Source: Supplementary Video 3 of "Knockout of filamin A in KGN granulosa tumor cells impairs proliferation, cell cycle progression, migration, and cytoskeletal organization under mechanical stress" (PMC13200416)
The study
The authors use CRISPR/Cas9 to delete filamin A (FLNA), an actin-crosslinking protein, in KGN cells, a human ovarian granulosa cell tumor line, and compare knockout clones with wildtype cells in growth, migration and response to mechanical stress.

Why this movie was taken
It is one of three wound-healing recordings (wildtype, KO 32, KO 33). Cells were grown in the two wells of a culture insert; removing the insert left a cell-free gap, here running horizontally between cell sheets at top and bottom. Single-panel phase contrast, no fluorescent marker, medium with 10% serum, 37 °C. One frame every 20 min; printed clock (h:min) from 00:00 to 71:40. Scale bar 100 µm.

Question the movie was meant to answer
How do cells lacking FLNA behave at and behind the gap edges over about 72 h, and how does the cell-free area change?

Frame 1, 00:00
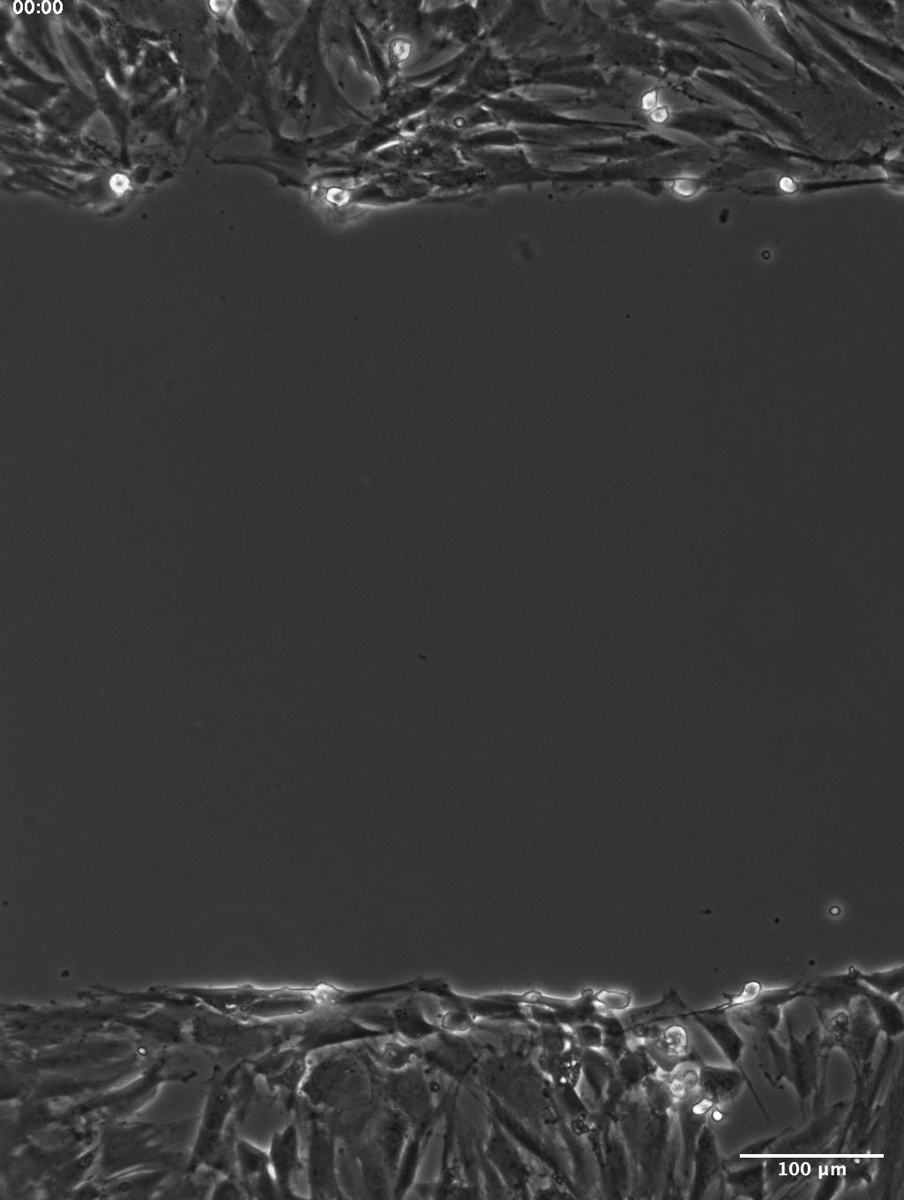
Two sheets of KGN granulosa tumour cells, probably the FLNA-knockout clone KO 33, face each other across about 550 µm of bare substrate. In cells generally, filamin A crosslinks actin filaments into a network and couples it to integrins and signalling proteins, helping the cortex resist load and adhesions transmit force. A cell at a free edge normally pushes out an actin-driven lamellipodium, grips the substrate, contracts its rear and pulls on its neighbours, while division behind the front can add cells. The experiment asks how much of this survives without filamin A: whether cells can polarise, advance and stay together. Loss could slow migration through poor force transmission, or loosen cells and let them scatter, so the outcome is not obvious.

At the start the cells have barely responded. Both borders are nearly straight, still moulded by the insert wall, and many edge cells lie stretched along it rather than pointing into the gap; only a few short points or thin skirts project. Behind them, spindle-shaped and flatter cells form a dense but imperfect layer with small openings. The scattered rounded, phase-bright cells could be dividing, dying or loosely attached; one frame cannot separate these. No cells have yet colonised the gap.

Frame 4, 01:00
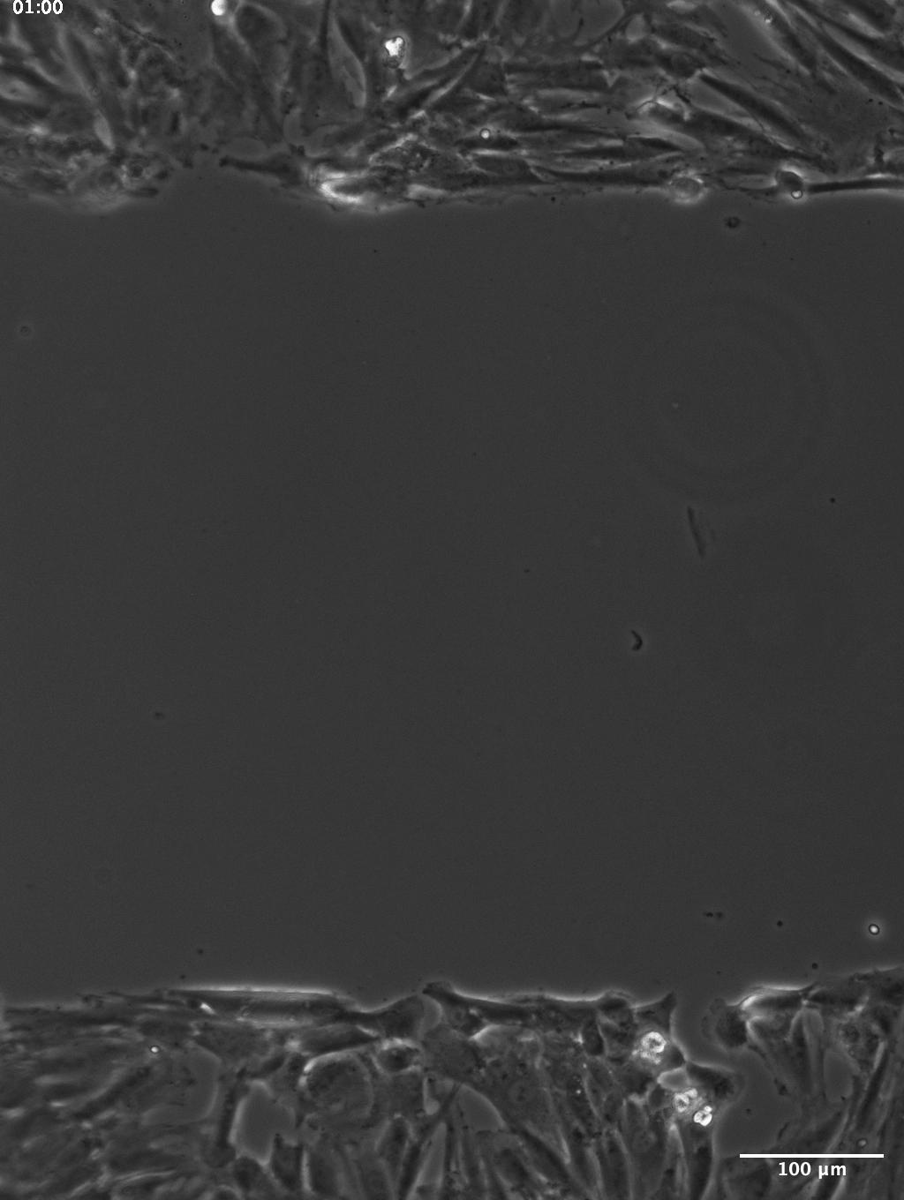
The sheets spend their first hour relaxing and re-attaching rather than advancing, and the cell-free gap is essentially as wide as before. Along the lower border, the cells lose a thin bridge that ran along the free edge. It is still there at 00:20 but gone by 00:40, leaving a cleft that joins an opening behind the front. The flanking cells have drawn back, and one ends in a short, blunt, ruffled margin. This looks like a tensed process letting go at a weak adhesion or cell contact. Missing filamin A could make such links fragile, but damage from lifting the insert could do the same.

Several of the rounded cells noted earlier, on both borders and in the upper sheet, have flattened and lost their bright halo within 20 to 60 minutes. They are therefore living cells re-spreading, probably after insert removal or division, so these cells can still build adhesions. A cluster beside the cleft stays rounded and may be dying.

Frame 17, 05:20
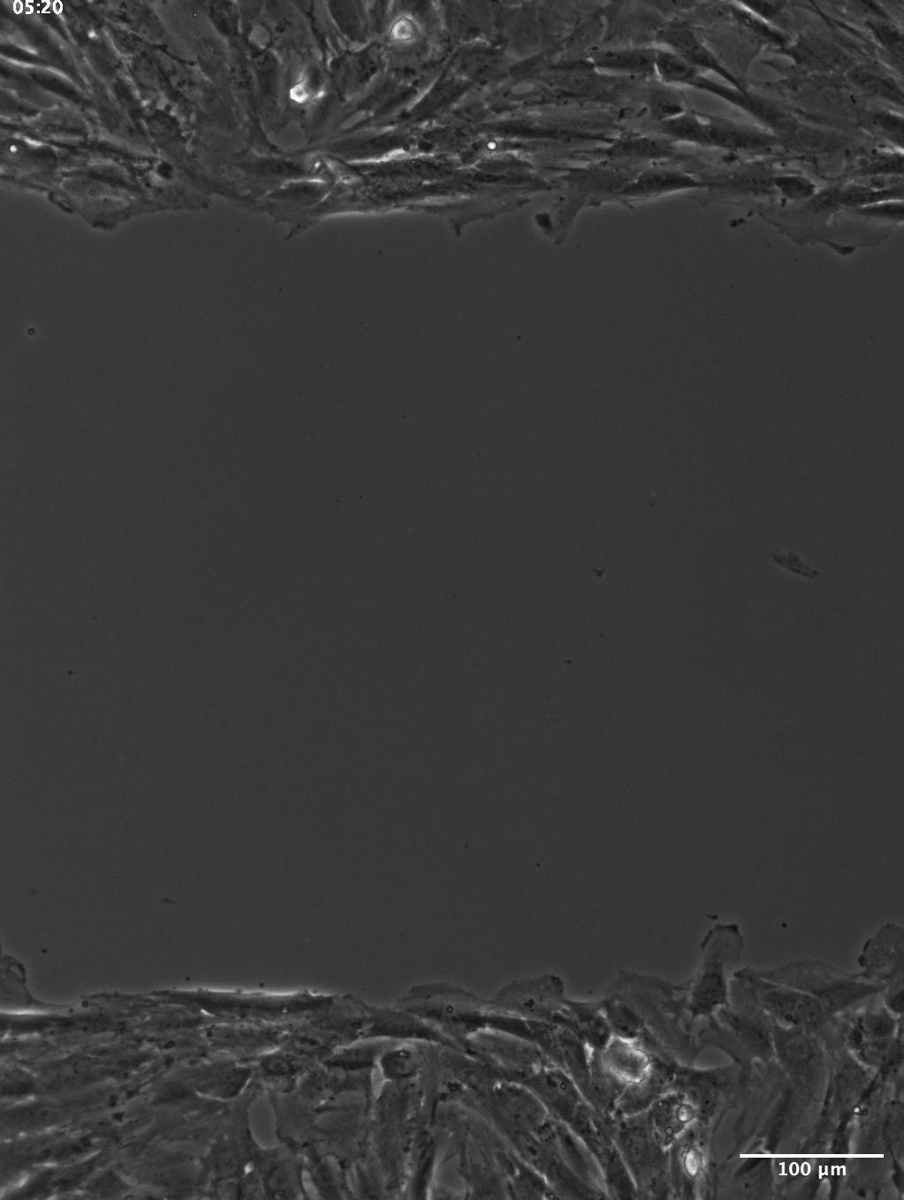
The edge cells have switched from re-attaching to protruding, and the first of them are polarising into the gap. On the lower border, the blunt, ruffled cell beside the cleft spreads a thin lamella across the opening by 02:20. It then turns that fan toward free space and, by 05:20, draws its body up behind a front roughly 50 µm ahead of the old edge. Neighbours also spread into the cleft and mostly reseal it, so that earlier break was not a lasting loss of cohesion.

This probably reflects Arp2/3-driven actin assembly, followed by adhesion and rear contraction. Filamin-deficient melanoma cells bleb and migrate poorly, but no widespread blebbing is evident here; filamin B might compensate, if this is the knockout.

Advance is uneven: the upper border puts out low skirts and points, while some lower-edge cells still lie stretched along the border. Overall the gap has narrowed only slightly. Some cells near the former cleft remain phase-bright, their fate unresolved.

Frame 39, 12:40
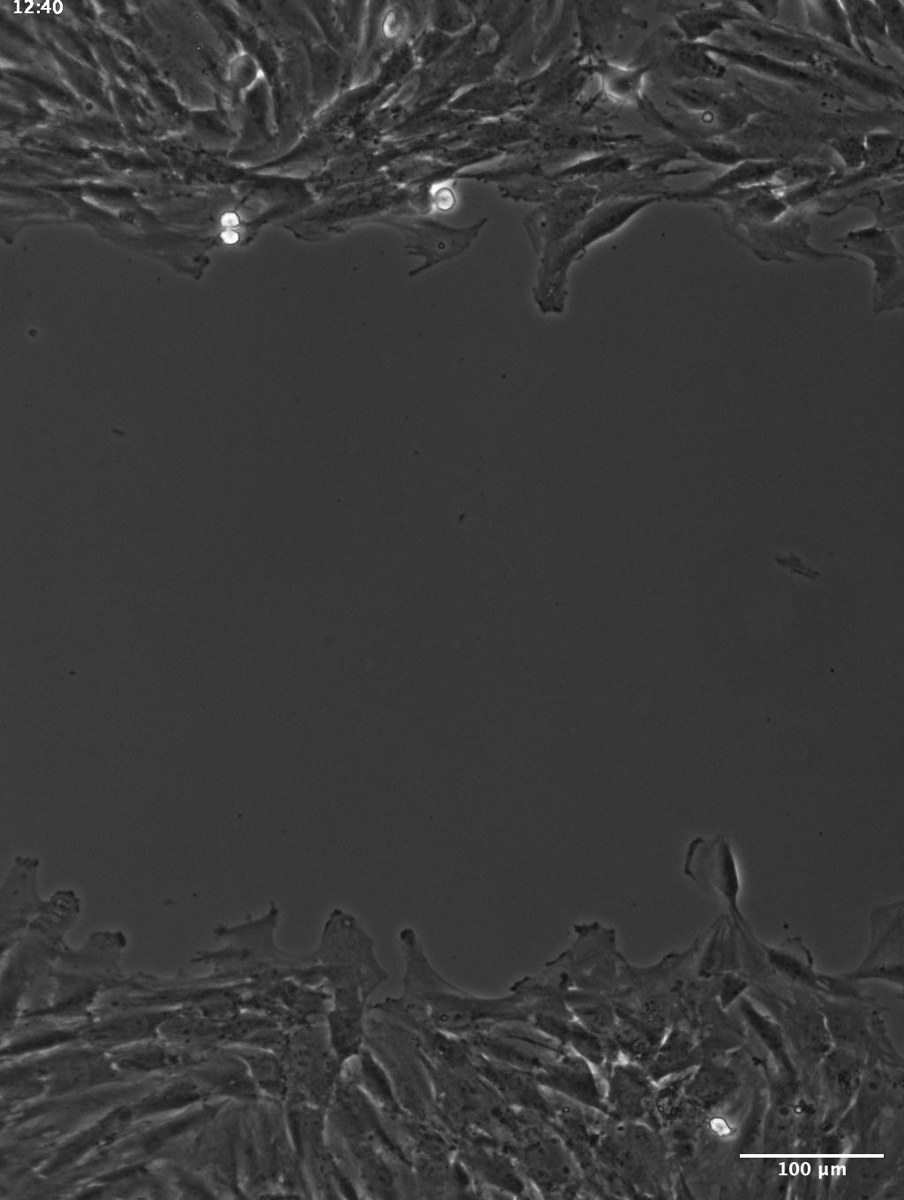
The sheets have moved from isolated protrusions to a ragged, many-fronted advance. Lower-border cells that lay stretched along the edge have been replaced by fans and blunt fingers, and the upper border now sends out its own leader, still trailing back along the sheet. The borders advance less than these tips, narrowing the gap by about 65 µm on average.

Division interrupts the first lower leader without ending its lead. It extends until 09:00, pulls in its fan by 09:20, is a bright sphere at 09:40 and two round bodies by 10:00. By 10:40 a re-spread daughter points into the gap with a small fan, and at 12:40 it spreads a broader one sideways while a thin tail tethers it to the sheet. An upper-edge cell with a ruffled lamella at 12:00 likewise rounds by 12:20 and is two round bodies at 12:40. These cells can thus let go for mitosis, and the lower leader's progeny regrip within the hour, whether or not filamin A is absent.

The large bright cell near the former cleft flattens by 09:00, so it was alive; smaller bright bodies there remain unresolved.

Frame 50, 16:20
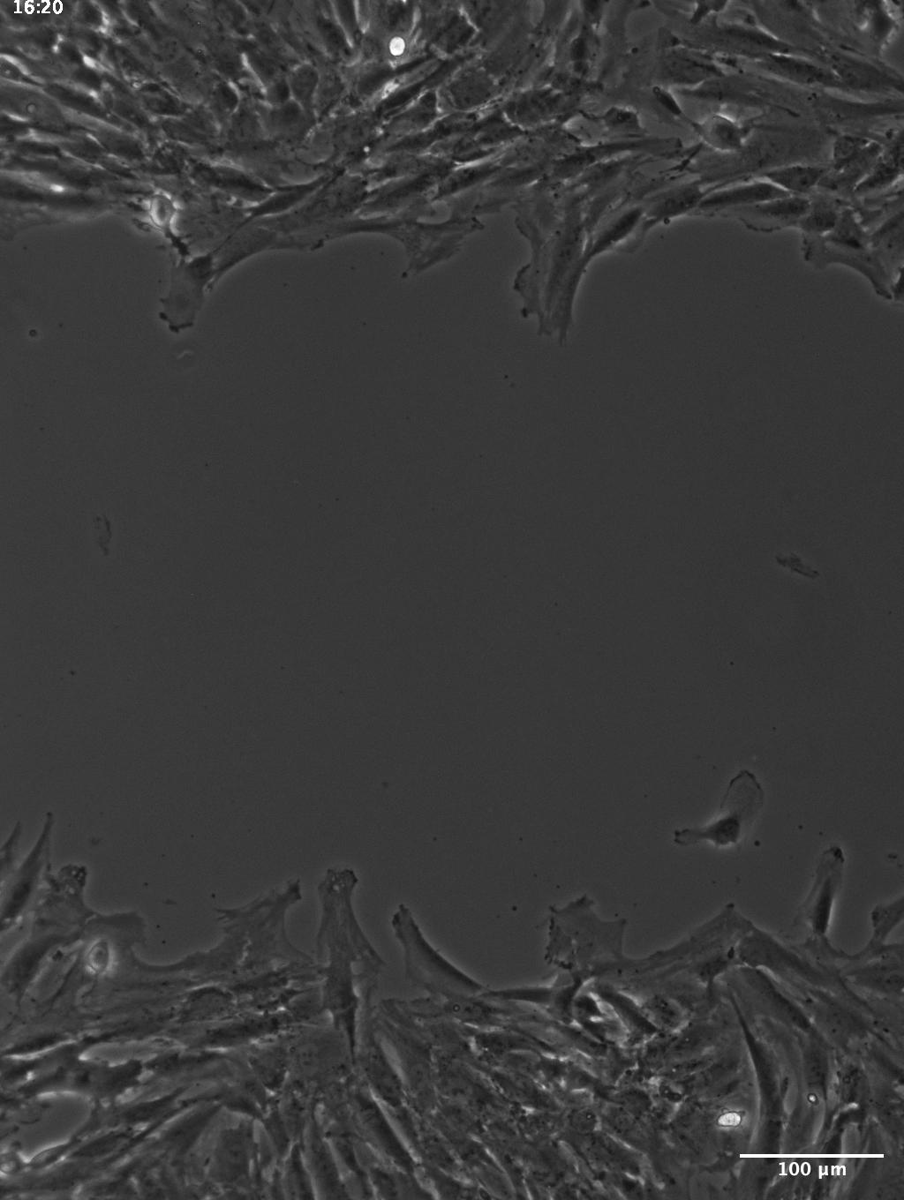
The lower leader has broken free of its sheet, so cohesion at this front is incomplete. Its tail thins from 13:20, a faint thread still spans to the sheet at 14:40, and by 15:00 nothing visible joins them, most likely because front traction and contraction overcame a thin, weak attachment. The cell changes direction while the thread still holds: its fan faces along the gap at 13:20, a new one grows on the opposite side from 14:00, and by 15:20 this one alone remains, pointing obliquely into the gap. A second process pulls against it at 16:20, so polarity is not yet stable, and the body gains only about 25 µm. Missing filamin A could favour escape, but in the companion wildtype recording cells also break away by about 15:00.

On the upper edge, the paired daughters flatten by 13:20, confirming division. A spindle in their place extends a fan about 30 µm farther by 16:20, so division can supply leaders. Beside the escape site another lower-edge cell, perhaps the freed cell's sister, becomes a second leader, its tip gaining about 60 µm.

Fingers lengthen while the border between them moves little. Smooth openings appear behind the lower front, perhaps because cells there are pulled apart faster than neighbours fill in.

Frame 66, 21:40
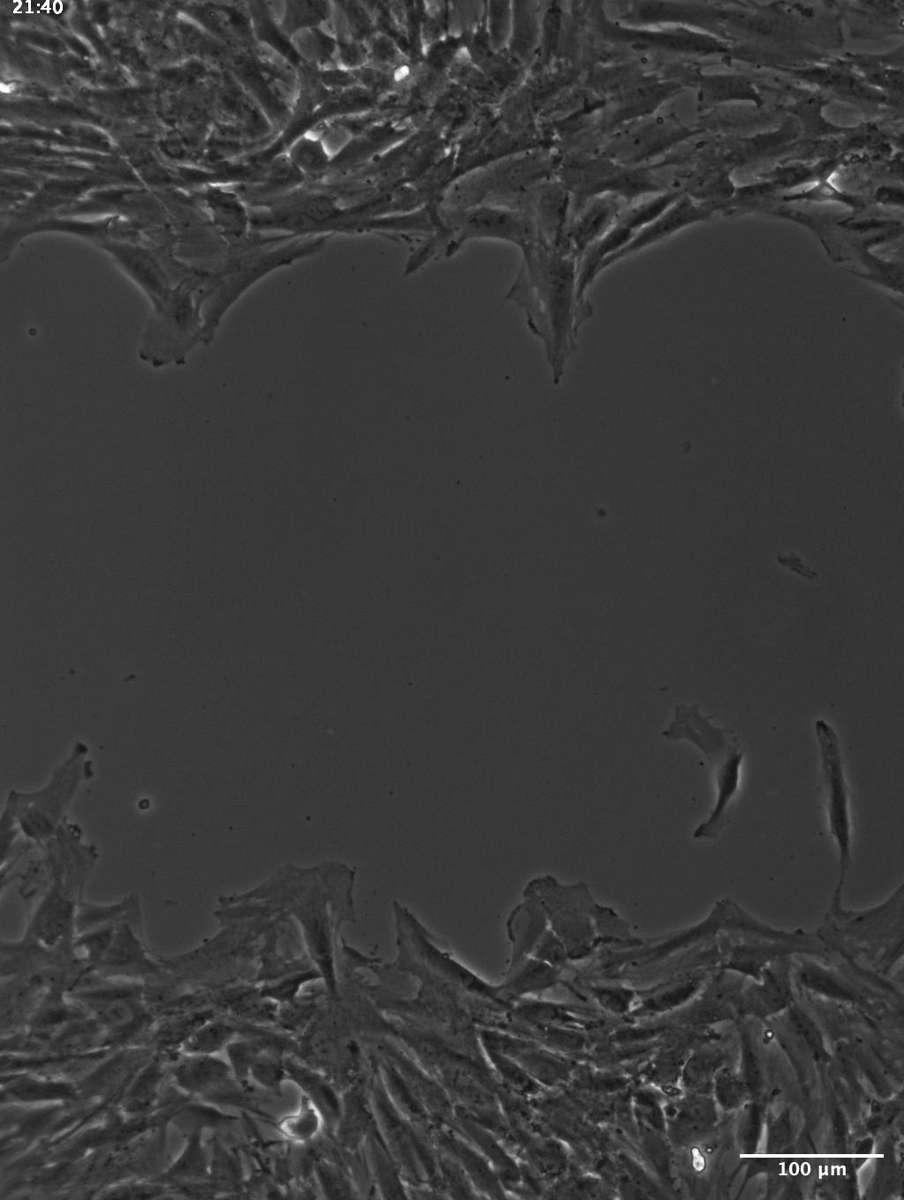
The front is now advancing through two modes: tethered fingers above and increasingly detached single cells below. On the upper border, flanking cells align behind both leaders, turning them into broad-based fingers bounded by smooth concave edges. The tips gain only about 25 µm, while the border between them barely moves. Such arcs often contain contractile actomyosin bundles in other sheets; here neighbours probably pull back on each leader as they follow it, so cells retain substantial cohesion.

The escaped lower cell retracts its extra process by 17:20 and again has a single fan facing the gap. From about 19:40 that fan veers sideways, and by 21:00 a foot grows from its rear, so its polarity lasts only a few hours. A second leader advances steadily, gaining about 90 µm at its tip until only a thin tail tethers it. These cells can therefore sustain adhesion and traction, whether or not filamin A is absent.

Behind the lower edge, a spindle rounds up by 18:20, looks paired at 18:40 and re-spreads by 19:00, consistent with division. The openings noted earlier have largely closed, weakening the idea of progressive thinning there.

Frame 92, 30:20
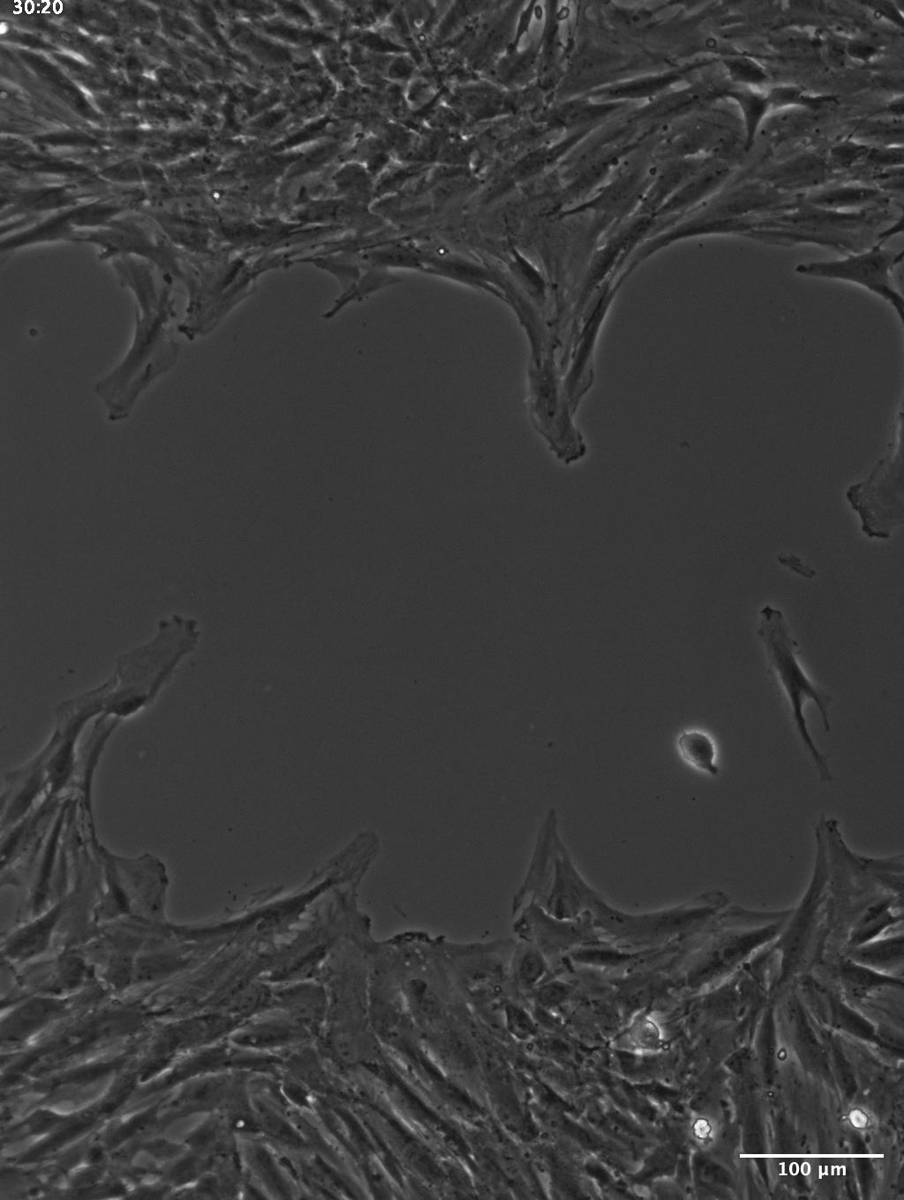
Multicellular fingers now carry most of the advance, and single cells contribute less. At the lower left, the leader gains about 90 µm while elongated followers align in a column behind it. Its tip is now roughly 140 µm from the nearest upper finger, though the borders between fingers move little. Attached neighbours probably keep each leader polarised, so collective traction still works here.

The central upper leader divides without costing the finger its lead. It rounds at 23:00, is a sphere at 23:20 and two bodies by 23:40, while a neighbour beside it holds a shorter tip. By 25:00 the re-spread progeny carry a broad ruffled front back along the old path, and the finger gains about 50 µm overall. Other brief roundings and re-spreadings near both fronts also suggest division.

The second lower leader's tail thins to a thread, faint at 26:40 and gone by 27:00, leaving a knob on the follower at 27:20, as expected when a tensed link recoils. The freed cell keeps moving forward. The first escapee keeps switching between two and three processes with little net progress. By 30:20 it has rounded, through division, detachment or death.

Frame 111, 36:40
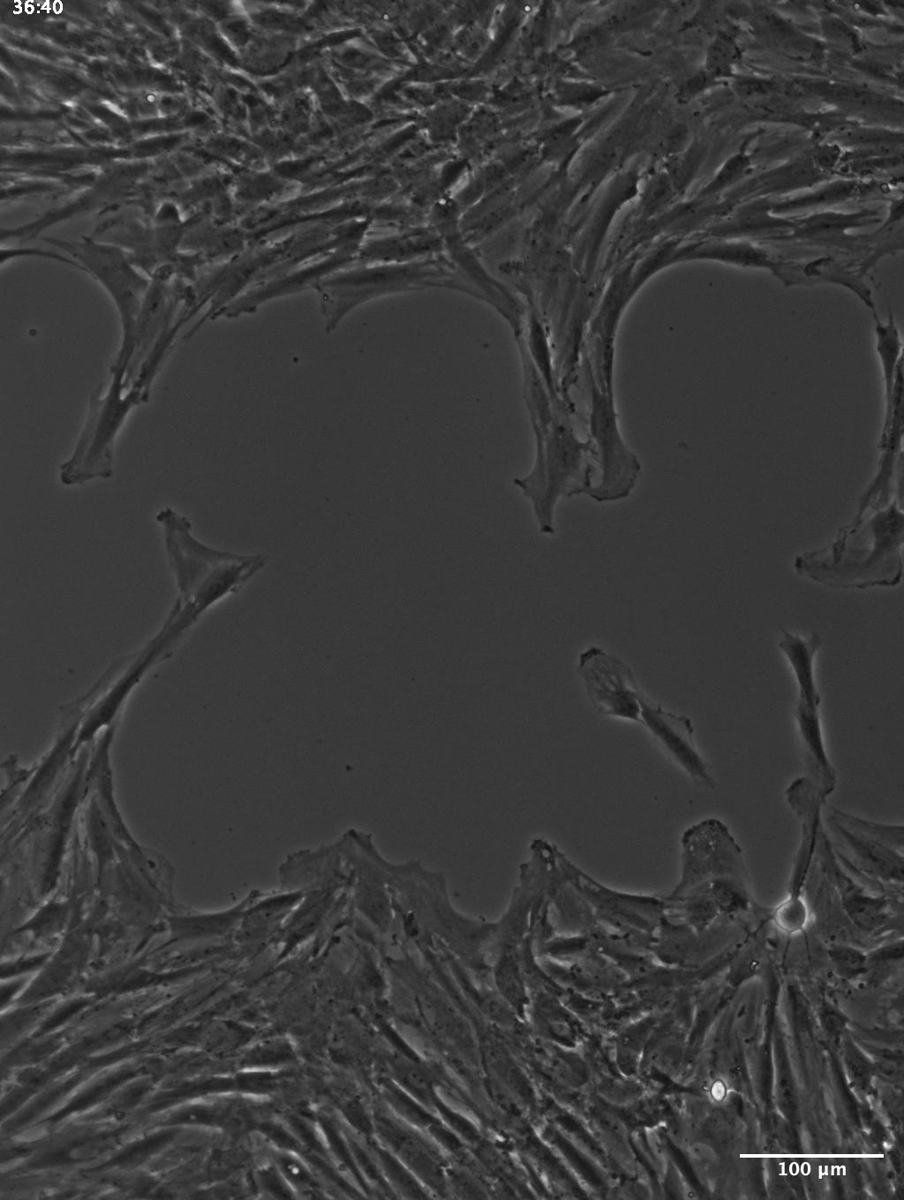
Division now turns the detached cells into small colonies inside the gap. The first escapee's rounding was mitosis, not death: it is two round bodies at 30:40 and has re-spread by 32:20 as two cells joined by a narrow waist. The daughters stay paired, perhaps through a lingering intercellular bridge, while one forms a fan facing the gap. The second escapee rounds on a retraction fibre at 33:20 and is two-bodied by 34:20; one daughter reaches back and meets the sheet by 36:20-36:40, so escape is reversible.

At the lower edge, a cell rounds at 31:20, notching the border, is two-bodied by 31:40-32:00 and lies as two side-by-side cells by 32:40. A broad lamella forms there by 36:40, so division briefly loosens the front, then helps refill it. The cells thus complete cytokinesis and regrip, whether or not filamin A is absent.

Fingers still lead: the lower-left leader gains about 75 µm and forks, ending roughly 50-60 µm from its upper counterpart, while the central upper finger gains about 50 µm and splits into two tips. Broad fans advance parts of the lower border, but the upper arcs barely move.

